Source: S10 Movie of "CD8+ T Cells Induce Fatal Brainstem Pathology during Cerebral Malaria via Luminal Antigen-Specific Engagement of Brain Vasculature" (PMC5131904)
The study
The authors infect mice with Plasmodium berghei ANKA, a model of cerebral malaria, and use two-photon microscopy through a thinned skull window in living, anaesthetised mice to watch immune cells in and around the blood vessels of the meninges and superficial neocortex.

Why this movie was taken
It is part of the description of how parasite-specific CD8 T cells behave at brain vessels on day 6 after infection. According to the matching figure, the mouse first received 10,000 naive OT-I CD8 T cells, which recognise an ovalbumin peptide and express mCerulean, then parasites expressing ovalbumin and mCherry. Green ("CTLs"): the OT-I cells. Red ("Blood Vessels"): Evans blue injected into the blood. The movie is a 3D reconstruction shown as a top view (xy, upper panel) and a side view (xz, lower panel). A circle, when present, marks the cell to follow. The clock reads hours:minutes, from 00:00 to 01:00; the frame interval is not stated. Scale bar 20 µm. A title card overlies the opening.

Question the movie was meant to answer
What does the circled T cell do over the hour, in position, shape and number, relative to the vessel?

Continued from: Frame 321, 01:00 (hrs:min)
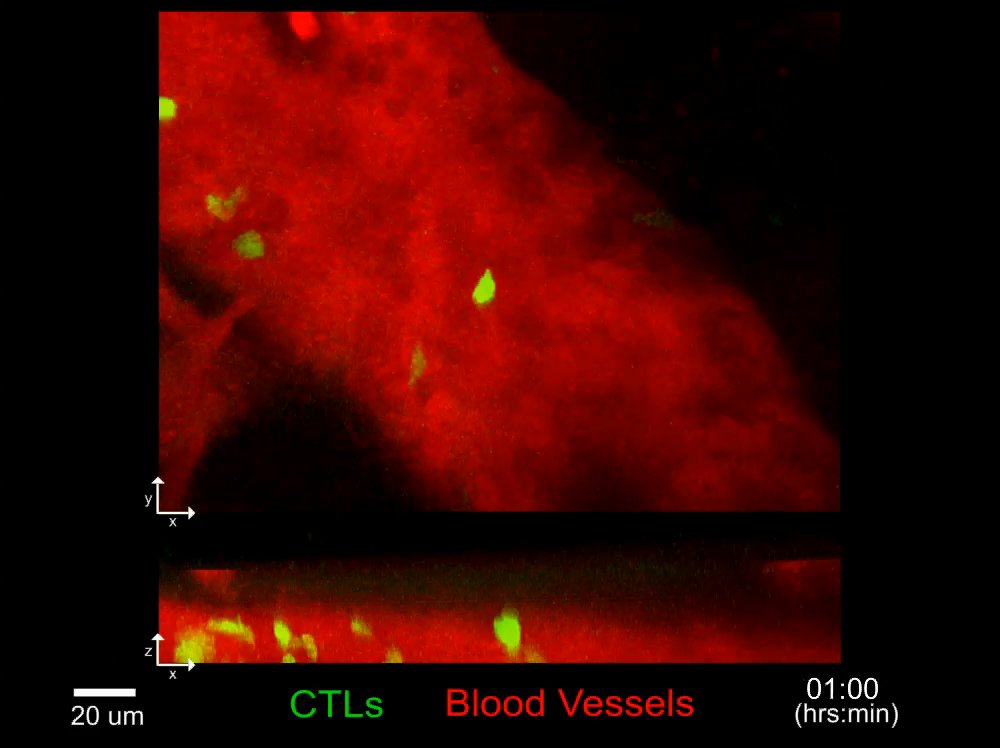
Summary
In this model, effector CD8 T cells stick to and crawl on inflamed brain vessels through integrins; in the same study's companion movie, blocking LFA-1 and VLA-4 clears most of them from the vessels. Here OT-I cells gather around a large, dye-filled vessel, probably a meningeal venule, and most crawl at about 4-14 µm/min. Their opposed and changing headings favour active crawling over drift with blood.

The circled cell stays round and in place from 00:00 to 00:08, very probably in mitosis. It is two-lobed at 00:10 and two separate, similar-sized cells by 00:12, as expected for an actomyosin ring cutting the cytoplasm. The daughters remain side by side until 00:29. One leaves by 00:31; the other polarises and starts crawling at 00:35-00:37. They diverge by 00:51. The probable leading daughter reaches the far margin, creeps along it and is lost after 00:57. The later-moving one fades at 00:47-00:49 near the imaged floor, and is probably the cell that then follows the lower margin until about 00:58. Meanwhile, other cells enter and leave, so one division does not clearly raise the local count. No gross plasma leak appears.

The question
The circled T cell holds its position, divides once, and yields two cells that later crawl apart. The movie answers this clearly for number and shape: one round body at 00:00, two lobes at 00:10, two bodies from 00:12 and still together at 00:16 and 00:27, in both views. Separation at 00:31-00:35 confirms two independent, living cells.

Position relative to the vessel is answered partly. Dye surrounds the parent and daughters in both views, supporting division inside the lumen, but overlapping depths and an unmarked endothelium leave the exact wall position unproven. The side view runs obliquely along the vessel rather than along one labelled axis, so neighbours in it need not touch. Late identities are also uncertain, and no wall crossing is seen.

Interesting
1. The parent keeps its place through mitosis, and both daughters lie at similar depth, roughly parallel to the wall. Adhesion may persist through rounding and orient the spindle. The stillness is clear; the mechanism is a guess from one cell. Labelled chromosomes and endothelium, with LFA-1 blockade during mitosis, would test it.

2. The daughters regain motility about five minutes apart. The slower one is drawn out at 00:29-00:31, then rounds up and steps back at 00:32 as its sister leaves, perhaps because a shared attachment let go. Unequal inheritance of adhesion or polarity proteins, or chance, could explain the delay. The delay is clear, its cause unknown. Many tracked divisions, with reporters for actin, the midbody and T-cell receptor signalling, would show whether it is systematic and whether antigen contact matters.

3. OT-I cells also move through dye-poor tissue beside the vessel, including at 00:56, and faint ones were there before the division. They are probably extravascular, so luminal and tissue patrol may coexist; the entry route is unseen. Another study found perivascular OT-I cells mostly arrested, at about 2 µm/min, on day 6 (PMC4643016), unlike the crawlers here; location, antigen load or cell number could explain the difference. An intravenous anti-CD8 label, reaching only cells exposed to blood, plus an endothelial marker would test this.

